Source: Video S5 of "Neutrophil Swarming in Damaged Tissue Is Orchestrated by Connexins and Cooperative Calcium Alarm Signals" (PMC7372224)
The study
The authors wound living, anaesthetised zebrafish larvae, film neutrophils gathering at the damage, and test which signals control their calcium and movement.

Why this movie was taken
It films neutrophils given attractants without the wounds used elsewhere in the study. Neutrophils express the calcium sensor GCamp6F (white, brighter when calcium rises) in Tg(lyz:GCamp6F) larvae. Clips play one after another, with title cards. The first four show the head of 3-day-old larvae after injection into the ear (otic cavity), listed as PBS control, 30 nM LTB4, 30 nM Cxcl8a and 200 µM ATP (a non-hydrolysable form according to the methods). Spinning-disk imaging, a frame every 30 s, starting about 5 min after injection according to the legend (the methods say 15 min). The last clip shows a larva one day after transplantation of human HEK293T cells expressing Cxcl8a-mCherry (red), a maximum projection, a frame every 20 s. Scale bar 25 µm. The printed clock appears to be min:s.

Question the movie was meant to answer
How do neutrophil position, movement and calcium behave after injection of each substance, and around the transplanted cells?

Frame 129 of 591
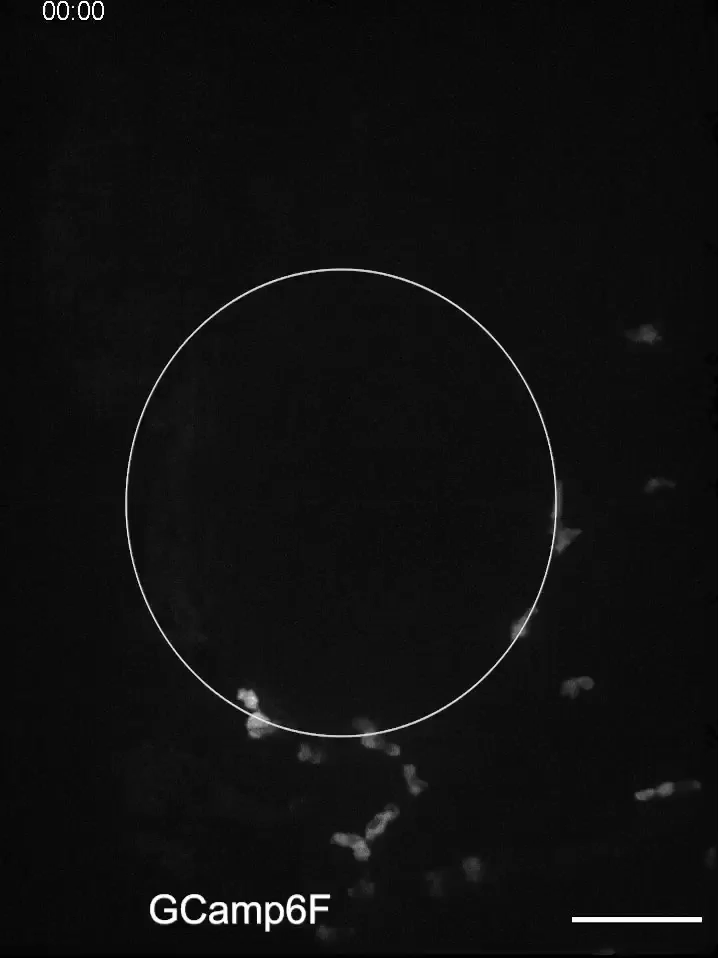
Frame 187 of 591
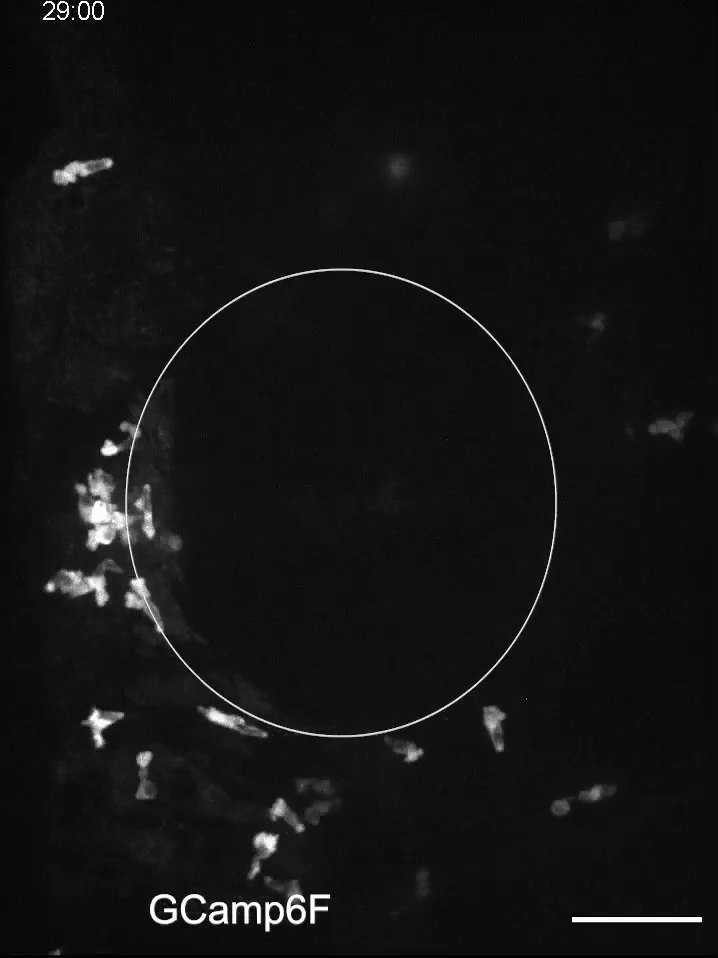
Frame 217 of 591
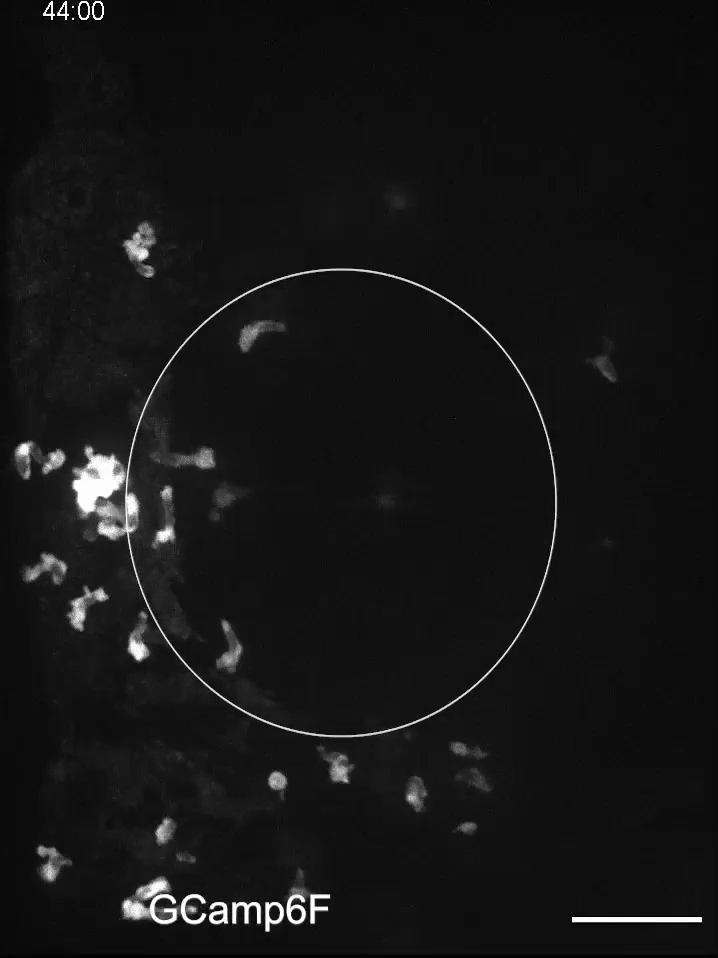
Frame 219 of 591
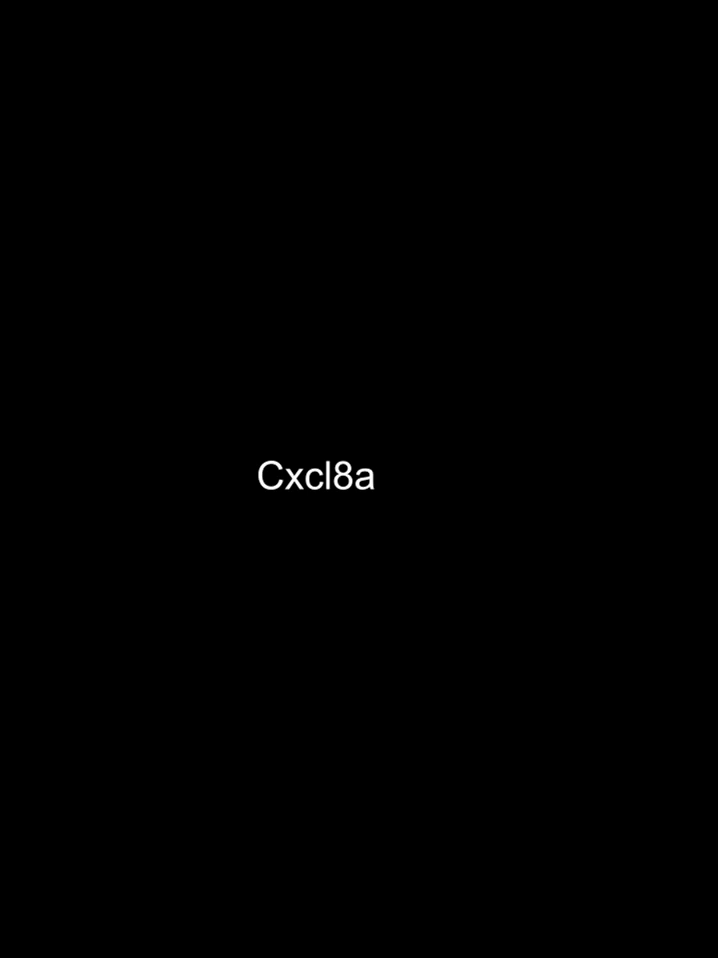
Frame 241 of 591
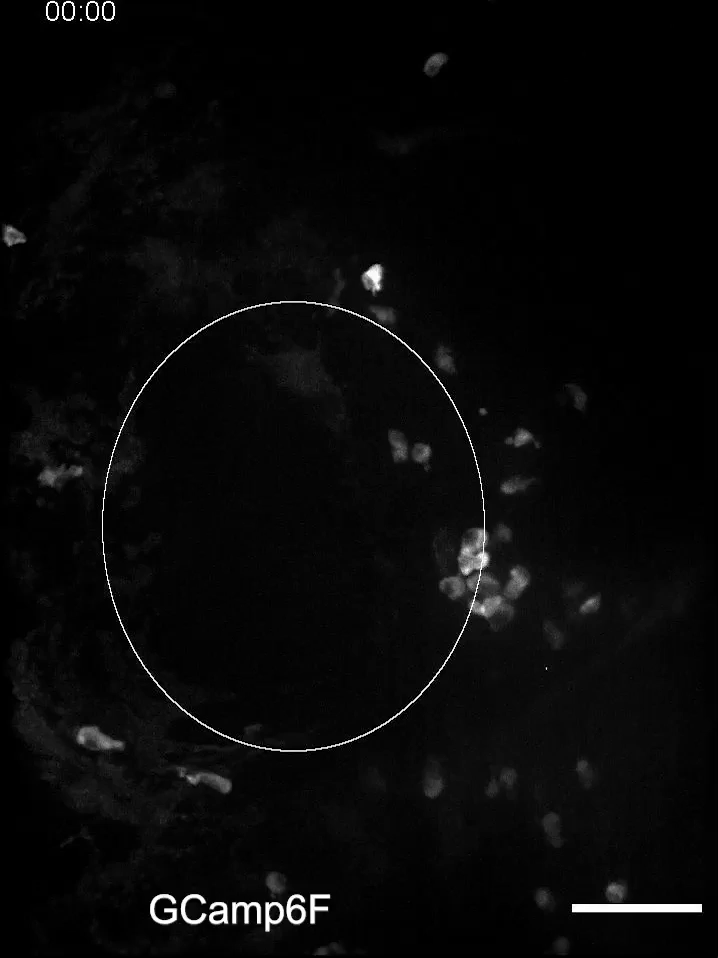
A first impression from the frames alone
Calcium flares at the LTB4 gathering site escalate from brief single-cell events to a core that stays bright. Seen: single or touching neutrophils at the wall flare within one 30 s interval at about 15:30, 18:30 and 22:30, then more strongly at 30:00. After 37:30 the core stays bright to the end, while cells away from it do not brighten in step. Inference: the site passes from isolated transients to a sustained local state, which could reflect relay between touching neutrophils, LTB4 made by the cells themselves, or one dying or injured cell at a needle site. The equally packed Cxcl8a cluster shows no such events, so packing alone does not explain it. Overlap and display saturation limit the reading of amplitude.

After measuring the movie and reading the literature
Wound-like calcium flares at an LTB4 gathering site
In the one fish shown after injection of the attractant LTB4 into the ear, neutrophils gathering at one spot beside the ear wall flared repeatedly with calcium for about 20 minutes and the core then stayed bright for the last 7 minutes, although the paper says LTB4 injection triggers no sustained calcium signal; what set this off was not tested.

The tests that would settle the cause are missing: no death marker, no calcium-insensitive reference, one LTB4 larva, and no ethanol clip although ethanol was the LTB4 vehicle. What follows is a description of one animal with an inferred cause.

Neutrophils in the LTB4-injected larva move along the ear's lower edge and gather at its left wall. From about 15 minutes cells there flare. Total site signal rises about 1.5-fold in a single 30 s frame at 15:30, 30:00 and 37:30. All 42 large saturated patches in the field lie within 40 pixels of one point; PBS and Cxcl8a have none and ATP one. At a lower threshold ATP has 44 patches, so the difference from ATP is one of degree.

Because the display saturates, I measured scattered light around the cells. The flares at 15:30, 19:00 and 22:30 add 2-3 grey levels; those at 30:00 and 37:30 add 12-14. After 37:30 the core remains bright for the last seven minutes, 229-250 against 99-236 before, while distant cells dim slightly. So 'brief, then stronger, then sustained' is right in outline. 'Escalating' overstates it: there is a quieter spell at 26-29 minutes, saturated fraction does not trend, and slow refocusing may add to the plateau.

Packing alone does not explain the site, since the dense Cxcl8a cluster barely changes. Isolated flares are ordinary, as one in ATP shows. Flickering is ordinary too: the one laser-wound core I measured also fluctuates strongly, which corrects my earlier reading.

The nearest known result is the source paper itself. At wounds, contact with necrotic cells starts a lasting calcium flux that passes between touching neutrophils through Cx43. The paper says no injected attractant triggered a sustained alarm. Fig. S4A shows this larva's bright cluster, while the mean of four LTB4 larvae is near ethanol. Fig. S6 shows LTB4 recruitment without calcium. The movie is thus one apparent exception, which does not refute the group result.

A small damaged focus fed by LTB4-recruited cells is my preferred inference (50%). A puncture alone is not enough, because the PBS and Cxcl8a larvae were injected too. LTB4 feedback without damage (25%), dying cells (15%) and optics for the plateau (10%) remain. The deciding experiment is LTB4 versus ethanol with propidium iodide and a reference colour, following each larva's brightest cluster, with and without BLT1 or Cx43 block.

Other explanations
(a) LTB4 feedback without tissue damage, about 25%. For: found in the LTB4 clip and not in the similarly crowded Cxcl8a clip; the authors propose LTB4/Cx43 feedback at wounds, where the BLT1 blocker U-75302 inhibits flux. Against: other cells in the same LTB4 larva do not follow (r = -0.01); LTB4 group mean about 1.14 versus about 1.09 for ethanol, read from bars.
(b) One or a few dying neutrophils leaking calcium, about 15%. For: the core covers only one to a few cells and is nearly stationary. Against: the paper says dying neutrophils lose GCamp6F and are usually ejected; here the bright area persists to the end. Not excluded.
(c) Optical stacking, focus or display clipping, about 10% for the plateau, <3% for the large flares. For: slow focus change, clipped display, outer-ring rise. Against: one-frame halo increments of 11.9 and 13.7.
(d) Ordinary fluctuation of migrating cells: explains isolated flares (ATP f414; LTB4 f133 and f153), poorly explains 42 of 42 saturated blobs at one point.

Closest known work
Nearest: PMC7372224 (source, opened). Same: lasting calcium in a neutrophil cluster. Differs: there at laser or mechanical wounds, and stated not to follow LTB4 injection. Left as new: one LTB4-injected larva that shows such a core. Flaring before the plateau is not claimed as new, because the measured wound core also fluctuates.
PMC8298094 (Isles 2021, opened, passages): swarms form around one pioneer neutrophil at a tailfin wound; similar single focus, no comparable calcium series in the passages read; its otic injection used ionophore.
PMC10393954 (GEM-LTB4 sensor, opened, passages): neutrophil LTB4 release after injury is rarely detected; does not show calcium in clusters in the passages read.
Seen only as search abstracts, not opened: PMC11201259 (ATP and formyl peptide, LTB4 synthesis and calcium in human neutrophils), PMC13206805 (repetitive calcium transients in zebrafish macrophages at wounds).

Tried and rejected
Withdrawn: my earlier statement that a wound core builds without large drops. That trace used the wrong spot and included static frames; on live frames the wound core also fluctuates, with steps down to 0.64-0.71 and up to 1.33-2.55 depending on radius, at about 66 s. LTB4 at 60 s: down to 0.58-0.65, up to 1.75-2.01. Flickering is thus not distinctive.
Rejected: steady escalation (a check shows three small then two large flares; a check a quieter period). Rejected: flares unique to LTB4 (ATP f414). Rejected: packing alone (Cxcl8a). Rejected: drift (≤1.4 px). Not rejected: slow focus change adding to the plateau.
Weak measurements: first halo baseline wandered between -3 and 0 before the flares, so its small early values were replaced by local increments; the jump scan missed f204; the fixed-spot scan is confounded by moving cells and gives ATP large steps too (2.9).
Rejected: that the authors could have missed the core because it lies outside the drawn oval; Fig. S4A's outline includes much of it.

